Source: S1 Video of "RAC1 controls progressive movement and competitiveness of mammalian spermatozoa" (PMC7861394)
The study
The authors ask whether the small GTPase RAC1 has a role in how mammalian sperm swim. They record sperm with computer-assisted sperm analysis (CASA), with or without RAC1 inhibitors such as NSC23766, and compare mice with different t-haplotype genotypes.

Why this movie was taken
It is the no-drug control of an NSC23766 concentration series. Wild-type (+/+, C57BL/6J) cauda epididymal sperm were kept 30 min at 37°C in capacitating medium without the drug, then filmed in a 100 µm deep chamber. Single panel, 4x dark-field objective, no fluorescent marker: sperm appear bright on a dark ground. CASA settings: 90 frames at 60 Hz (1.5 s). The software overlays tracks and marks: blue (looks cyan), highly progressive; green, motile but less progressive; red, immotile; yellow, late tracks (started after the first 10 frames, excluded). Some tracks are white-grey, which the caption does not explain. Track overlays are already drawn in the first frame. No scale bar or clock; the logo is the CASA maker's.

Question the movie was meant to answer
How do wild-type sperm move, and what shape are their tracks, without the inhibitor?

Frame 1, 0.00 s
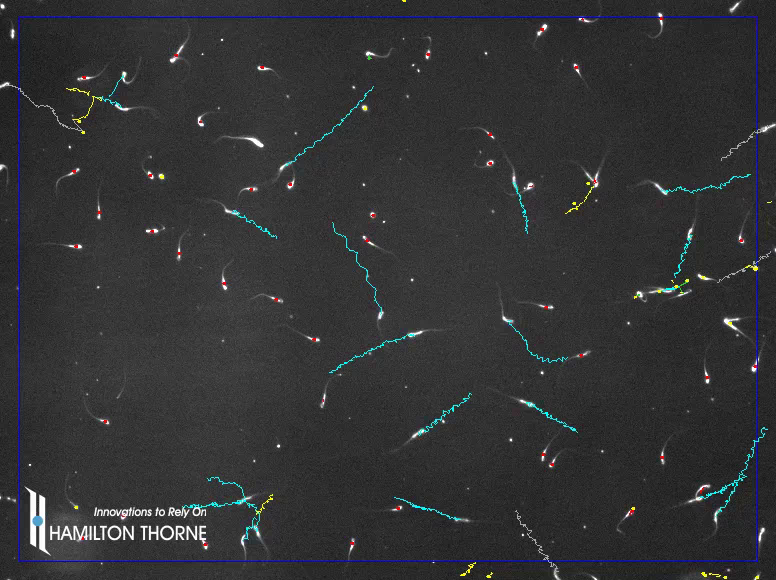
These are mouse sperm from the cauda epididymis, each a compact head carrying the DNA and a long flagellum that drives it. In the flagellum, dynein motors slide axonemal microtubules using ATP, and the sliding becomes a bending wave that pushes the cell head first. In capacitating medium, bicarbonate and calcium are known to raise cAMP-PKA signalling, which speeds the beat and can later lead to hyperactivation. The study asks whether RAC1, a GTPase switch, helps keep this swimming directed; these wild-type cells, without inhibitor, set the baseline.

The population is mixed. Well over a dozen sperm are classed as highly progressive, while a larger number are scored immotile, their tails straight or gently curved. Those may be dead, damaged or quiescent, which one frame cannot separate. Because the tracks are already drawn, they preview the recorded paths, and most swimmers have a head at one end of a long, nearly straight or shallowly curved track. The fine zigzag along each track is the head swinging sideways. In other mouse sperm the beat is asymmetric, and rolling about the long axis in time with it turns that bias to alternate sides, so the average path is straight (PMC4354980); the same probably applies here. One sperm right of centre follows a clear arc, perhaps where rolling fails to even out the beat. No tight circling stands out among the progressive cells. Two V-shaped objects toward the right, each trailing two tapering tails, are probably pairs joined at the head.

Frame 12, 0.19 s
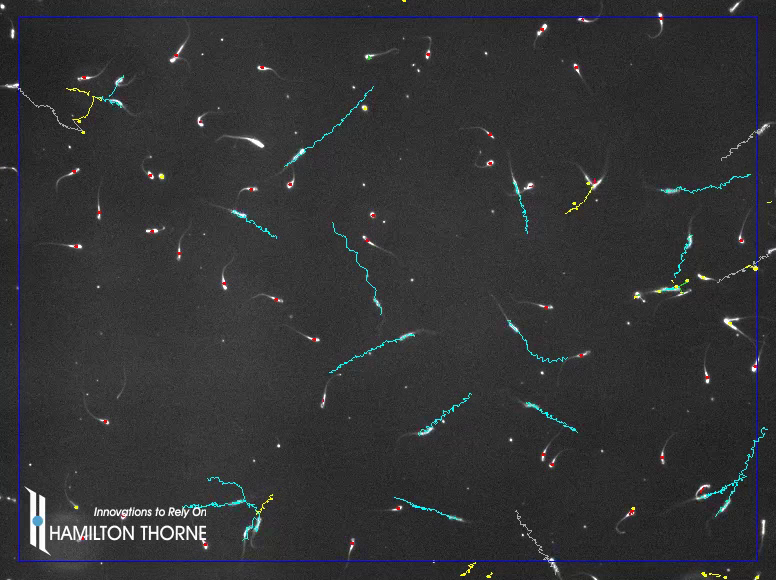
The highly progressive sperm are swimming head first along their recorded paths, with the flagellum trailing, so the heads seen at the track ends at 0.00 s were at their starting points. They have covered between about a tenth and nearly half of a visible cell length, roughly a tenth of their tracks in an eighth of the recording, which fits a fairly steady pace. Along the way the head tilts to one side and back while the tail whips across, tying the fine zigzag to alternating bends, probably from dynein activity switching between opposite sides of the axoneme.

The arc-swimmer is still on the straighter first part of its path, so its turn has yet to come.

A less progressive sperm near the top changes its tail curvature but hardly advances: its motor works, but its head may be stuck to the glass or its beat ineffective. Nearly all the immotile-scored sperm hold both head position and tail shape, so they are not beating over this interval, though quiescence and death remain indistinguishable. One near the lower edge is an exception: its hooked tail tip curls tighter while the head stays put.

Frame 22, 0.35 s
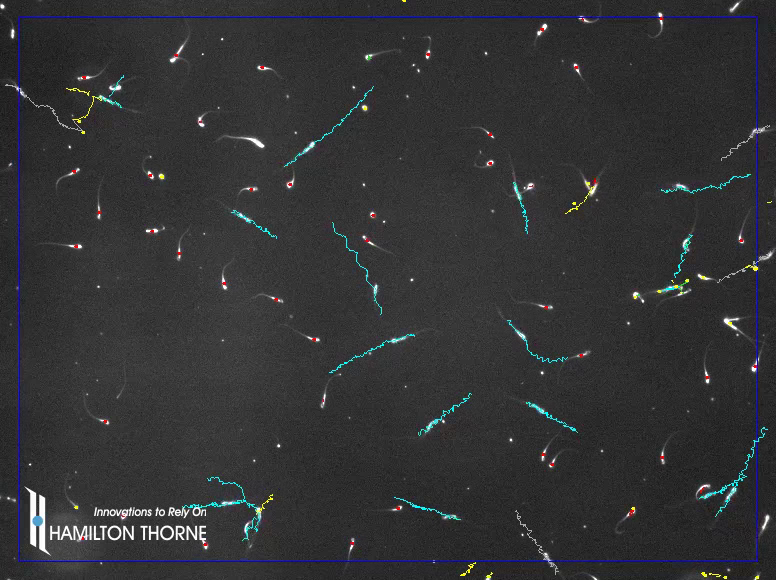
The progressive sperm keep converting alternating tail bends into steady forward travel. In this interval most add roughly as much path as in the first, and the long-tracked swimmer in the upper centre is now about a quarter of the way along, close to what a constant pace predicts.

The arc-swimmer's head turns well off its line of travel and then back within a few hundredths of a second, yet the cell stays on course. Each sideways swing is nearly undone by the next, either because opposing bends match or because the cell rolls and turns an asymmetric beat to the other side.

Pace differs between cells: a swimmer beside an immotile sperm at upper right advances less than half as far as the long-tracked one, although its head also swings. It may have a weaker or less effective beat, or drag near a surface may slow it.

One progressive sperm at upper left is strongly bent just behind the head. Its outline shrinks to a compact bar and reopens as a C while the cell drifts forward, as a hooked cell would look when rolling through an edge-on view. That could be hyperactivated-like bending or a deformed flagellum. Nearly all the immotile sperm still hold their positions and tail shapes; the one near the lower edge opens and recurls its hook.

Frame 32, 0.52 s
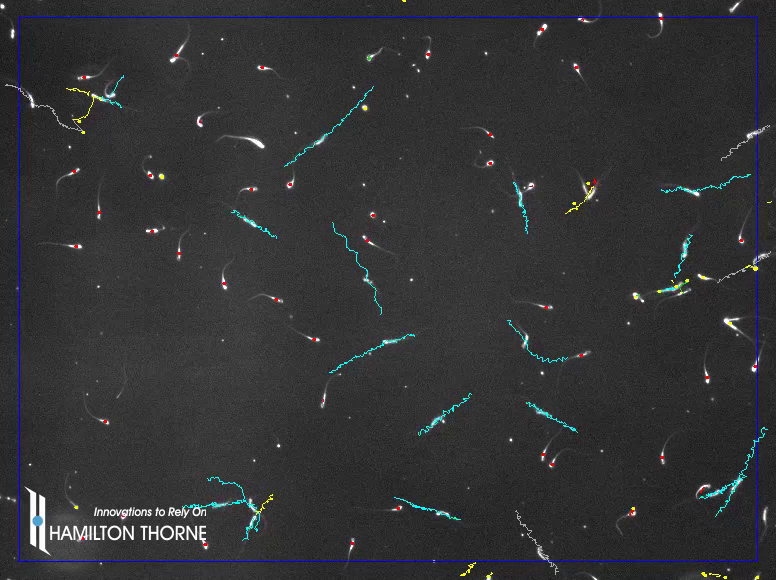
The progressive sperm still hold their course while their heads swing through large angles. A central sperm with an unusually coarse zigzag now points its head across its own path, yet it is over a third of the way along its track, as is the long-tracked swimmer above it. The two differ more in head swing than in pace. Each full swing of the coarse swinger takes a little over a quarter of a second, and its head dims and brightens about twice per swing. In other mouse sperm a flash of the head marks each roll, once per beat (PMC4354980), so this cell is probably beating near seven times a second and rolling each time, though blur during fast swings could also dim it.

The arc-swimmer's head has been held to the steep side of its path for more than 0.1 s, longer than its earlier swings, so its sideways bias is no longer being promptly undone.

The sperm with white-grey tracks also advance steadily; their tracks all cross the analysis border, which probably explains their separate class. The less progressive sperm near the top rebends its tail almost in place, again suggesting a working motor without effective propulsion. The immotile-scored sperm near the lower edge also straightens and rehooks its tail, while the other immotile cells stay still.

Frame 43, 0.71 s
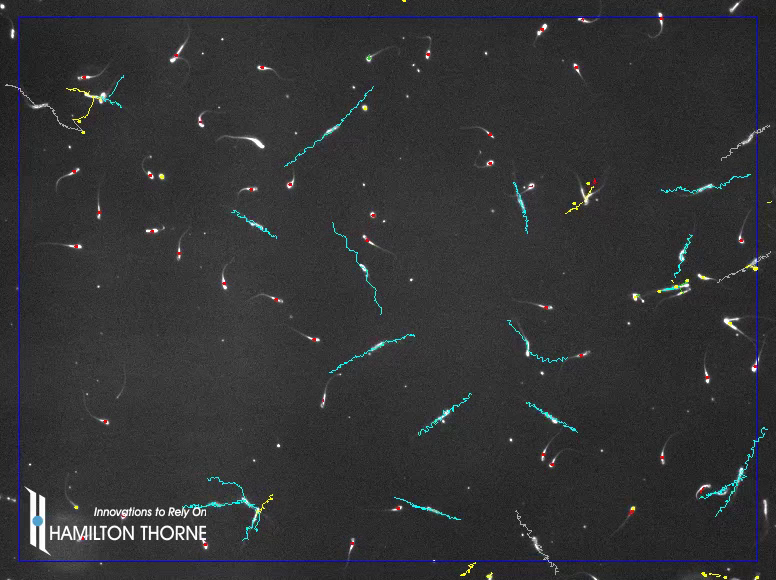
The progressive sperm are still swimming steadily: near the recording's midpoint, the long-tracked swimmer in the upper centre and the coarse swinger below it are each about halfway along their tracks. The arc-swimmer has kept its head on the steep side throughout, and its path has bent that way by about 30°, opposite to the longer curve drawn ahead of it. A one-sided beat that is not reversed by rolling would do this, though contact with the glass is also possible. Below it, another progressive sperm bows briefly to one side, then realigns with its track, showing a strong bend absorbed without loss of course.

The active sperm near the lower edge, scored immotile, changes most in this interval. Its hooked tail straightens in about a tenth of a second and stays extended while its head barely moves. It may be tethered by the head or beating intermittently, though a roll could also alter its outline. Scoring based on head travel can miss such a cell.

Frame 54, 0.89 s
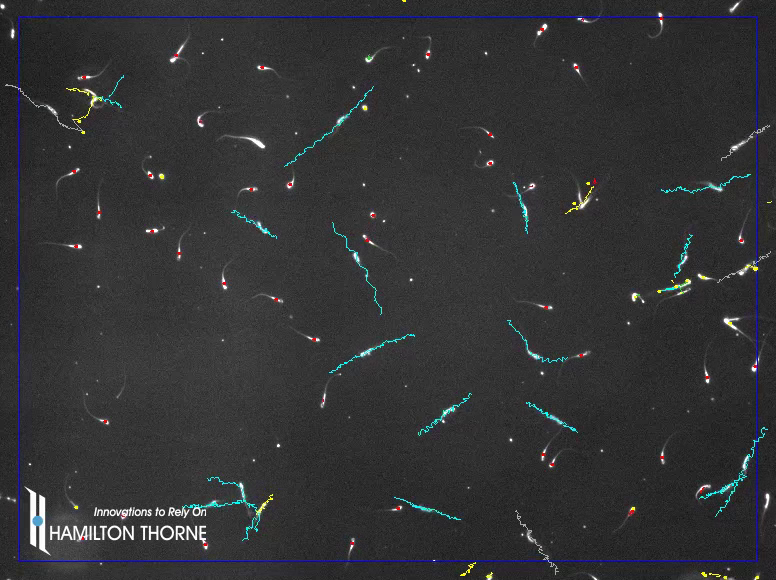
The arc-swimmer is now turning back toward the shallow arm of its path while it keeps beating. Its head swings toward the new direction, partly back to the steep one, then lies along the shallower arm. The course change is therefore built up over several opposing bends rather than made in one stroke. Its bias has switched sides since the steep stretch, which fits a roll that turned an asymmetric beat over: in other mouse sperm, sparse rolling makes abrupt course changes (PMC4354980). Contact with the glass could also do it. Its forward progress continues at about the earlier pace, so the turn costs little propulsion.

The long-tracked swimmer and the coarse swinger below it are both about three-fifths along, with neither visibly slowing.

In the upper-left group, the hooked sperm crosses a neighbour's tail. Its bend now opens to the opposite side from before, as expected if the bent cell is rolling as it travels. The excluded late-track object at upper right has a V outline with two tapering tails meeting at the leading tip, probably two sperm joined at the head. It keeps advancing tip first at roughly the pace of the slowest progressive swimmers; exclusion from the counts does not mean lack of motility.

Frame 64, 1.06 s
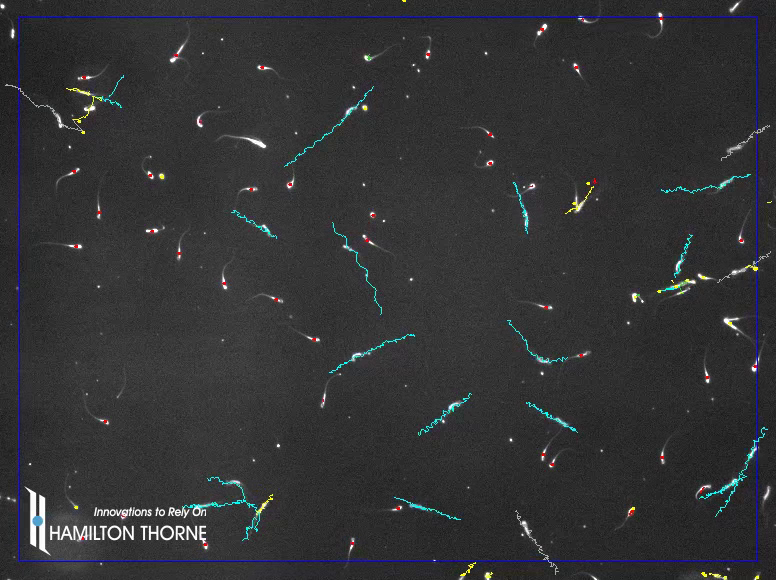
The progressive sperm keep converting alternating bends into travel: the long-tracked swimmer in the upper centre and the coarse swinger below it are each nearly three-quarters along their tracks, again without obvious slowing. The arc-swimmer has swung from the steep to the shallower arm, turning while still advancing.

A sperm in the lower-left group turns more sharply. Its body first points steeply along its track, then swings through about 60° in about a tenth of a second and stays along the new arm. An unusually asymmetric bend or a roll that reverses its bias could do this, but neighbours and the glass are also possible causes. By contrast, a swimmer near the lower-right border throws its head far off course, then realigns within about 0.05 s, so a large swing alone does not make a turn; the next swing must fail to undo it.

The hooked sperm at upper left has separated from its neighbour and shows a compact, bar-like outline again, as at about 0.3 s. The bend has probably turned edge-on rather than straightened, which would make one roll take about 0.7 s.

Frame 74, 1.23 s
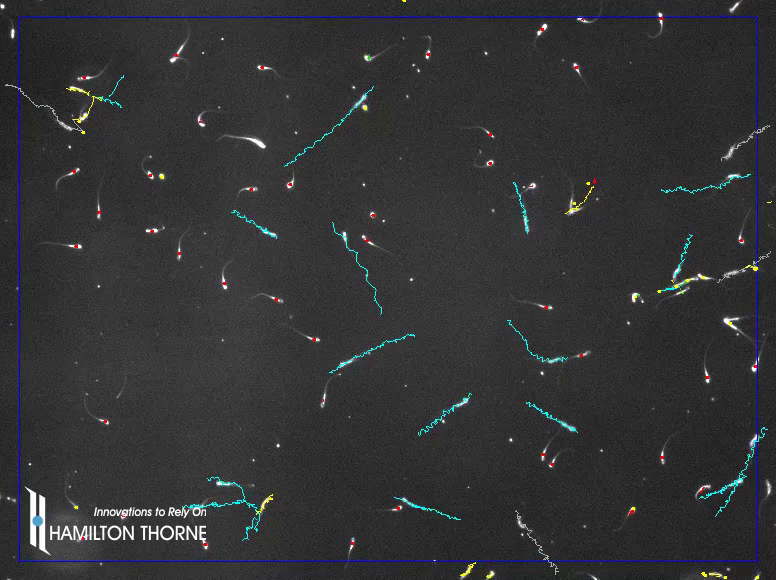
The progressive sperm continue their paced, directed swimming; the long-tracked swimmer and the coarse swinger are both past four-fifths of their tracks, so no flagging of the motor shows within this short recording.

The two turning cells now behave differently. The arc-swimmer keeps curving the same way, its average head direction shifting by about another 30°, while its head tilts off line and comes back. Its bias therefore persists across several beats, as in a sperm that beats asymmetrically without rolling; in other mouse sperm, those that do not roll swim in circles (PMC4354980). The sharp turner in the lower-left group keeps roughly along its new arm, so its turn was brief, from a few asymmetric bends, a roll, or a passing contact. The frames cannot choose between these.

The hooked sperm at upper left opens from a bar into a C once more, so its bend is retained as it travels. The joined pair at upper right keeps its V while one member's tail flexes, and still moves forward at about the pace of the slowest single swimmers. At least one flagellum of the pair is therefore working. Most immotile-scored sperm stay put.

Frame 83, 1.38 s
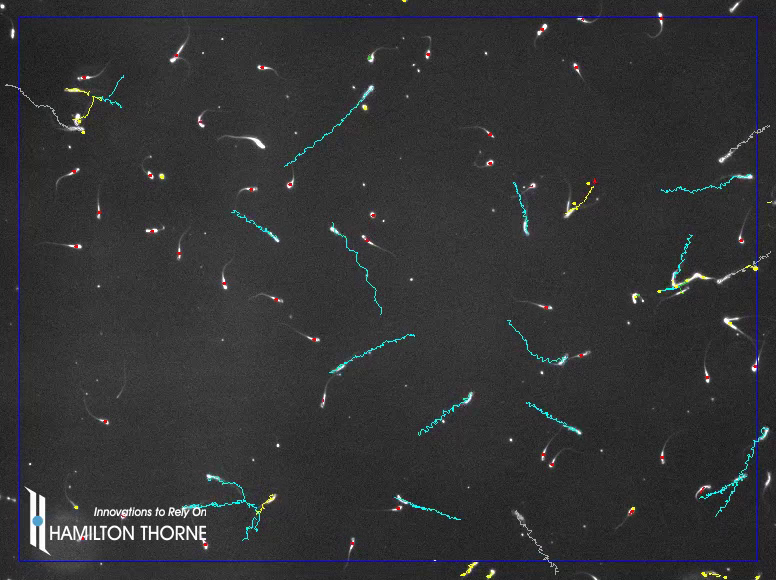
The progressive sperm have almost completed their recorded paths without flagging. The long-tracked swimmer and the coarse swinger lie close to their track ends with about a tenth of a second left, and the sharp turner in the lower-left group is still following its new arm.

The arc-swimmer throws its head off line, realigns, then tilts again about a tenth of a second later, and between swings its average direction keeps turning the same way. That spacing suggests roughly ten beat cycles per second, close to the 8.7 per second measured for mouse sperm in bicarbonate medium (PMC4354980). Repeated tilts toward the inside of the curve fit a lasting one-sided bias better than a single brief push.

Poor propulsion takes different forms. The less progressive sperm near the top bends its tail into a stronger curve with little head travel, so its motor is active. By contrast, an excluded V-shaped object near the right border keeps its angle throughout. Each arm has its own bright front segment fading into a long tail, so it is probably two motionless sperm joined at the head.

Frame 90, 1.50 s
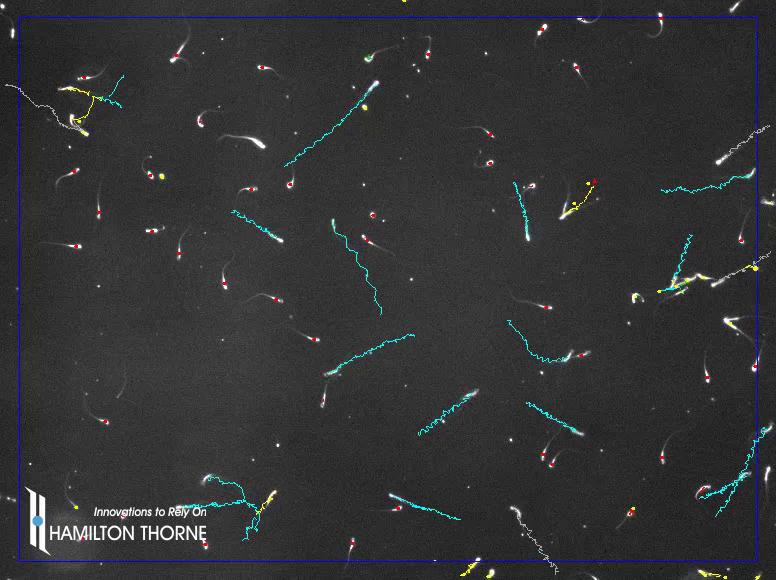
The progressive sperm finish the recording still beating and travelling: the long-tracked swimmer and the coarse swinger reach their track ends without visible slowing. The arc-swimmer tilts, realigns, then tilts again about 0.1 s after its last tilt, which supports a beat of roughly ten cycles per second, and it ends still curving the same way. The sharp turner in the lower-left group ends with its head bent sharply off its new arm; the record stops before showing whether this is an ordinary swing or another turn.

The less progressive sperm near the top flattens its strong tail curve with little head travel, again an active but ineffective motor. The V-shaped object near the right border keeps its angle, as a motionless joined pair would.

Without inhibitor, then, motile wild-type sperm mostly follow fairly straight, finely zigzagging paths with occasional turns, and none completes a circle in 1.5 s. That fits sideways bias being evened out beat by beat, through opposing bends or rolling, but RAC1's part can only be judged against the drug-treated samples.

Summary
Each mouse sperm swims by turning dynein-driven sliding of axonemal microtubules into alternating flagellar bends. Each bend swings the head sideways, and the next largely undoes it, leaving a finely zigzagging but directed path. In other mouse sperm, rolling in time with the beat lets an asymmetric beat give a straight average path (PMC4354980). From 0.00 s the population is mixed: well over a dozen progressive sperm swim among a larger number scored immotile. The long-tracked swimmer and the coarse swinger keep a nearly even pace, about a quarter along at 0.35 s, three-fifths at 0.89 s, and at their track ends by 1.50 s.

The arc-swimmer first bends to the steep side (about 0.4 to 0.75 s), then curves the other way and is still curving at 1.50 s. A lower-left sperm turns more sharply near 1.0 s. Unrolled asymmetric beating, a roll that reverses the bias, or contact could explain these.

A hooked sperm at upper left shows its bend first to one side, then the other, then the first again, probably rolling about once per 0.7 s as it travels.

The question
The movie answers this clearly for the progressive sperm in this field, and partly for wild-type sperm in general. Without inhibitor, they advance head first along nearly straight or gently curved tracks with fine zigzags. The frames at 0.00, 0.35, 0.89, 1.23 and 1.50 s show cells moving steadily along those tracks. Turns occur, and the arc-swimmer's curve is sustained, but no progressive cell completes a circle. Many sperm barely move, and net distance among the clearly followed swimmers varies about 2.5-fold, from roughly 1.4 to 3.4 visible cell lengths in 1.5 s. In the 50 µM NSC23766 movie of the same series, by contrast, more than a dozen tracks are circular. One field, 1.5 s and a two-dimensional view limit generalisation, and a movie pair alone cannot show that RAC1 is the inhibitor's relevant target.

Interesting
1. The V-shaped late-track object at upper right is probably two sperm joined at the head. It advances tip first from the start and travels nearly as far as the slowest progressive swimmer, yet an early fragment of its track was scored immotile and the rest excluded. The movement is clear; the joining is likely. In other work a trio attached at the head progressed faster than single sperm (PMC4354980), whereas this pair is slow. High-magnification filming would show how the heads attach and whether both tails beat.

2. The coarse swinger stays within about 15% of the long-tracked swimmer's pace despite much wider head swings. It swings about 3.5 times a second while its head brightens about seven times, as expected if it rolls once per beat. I am fairly sure of the rates, less of the rolling, since blur could also dim the head. Filming at several hundred frames per second, with the head's two faces resolved, could test whether rolling fails in the circling, inhibitor-treated cells.

3. Some sperm with little head travel still bend their tails, including one scored immotile, which flexes from the start and straightens by 0.71 s, and a less progressive one near the top. Tethering or weak beating could explain this. The bending is fairly certain. Viability staining and gentle flow to free stuck heads would separate dead, tethered and weakly beating cells.

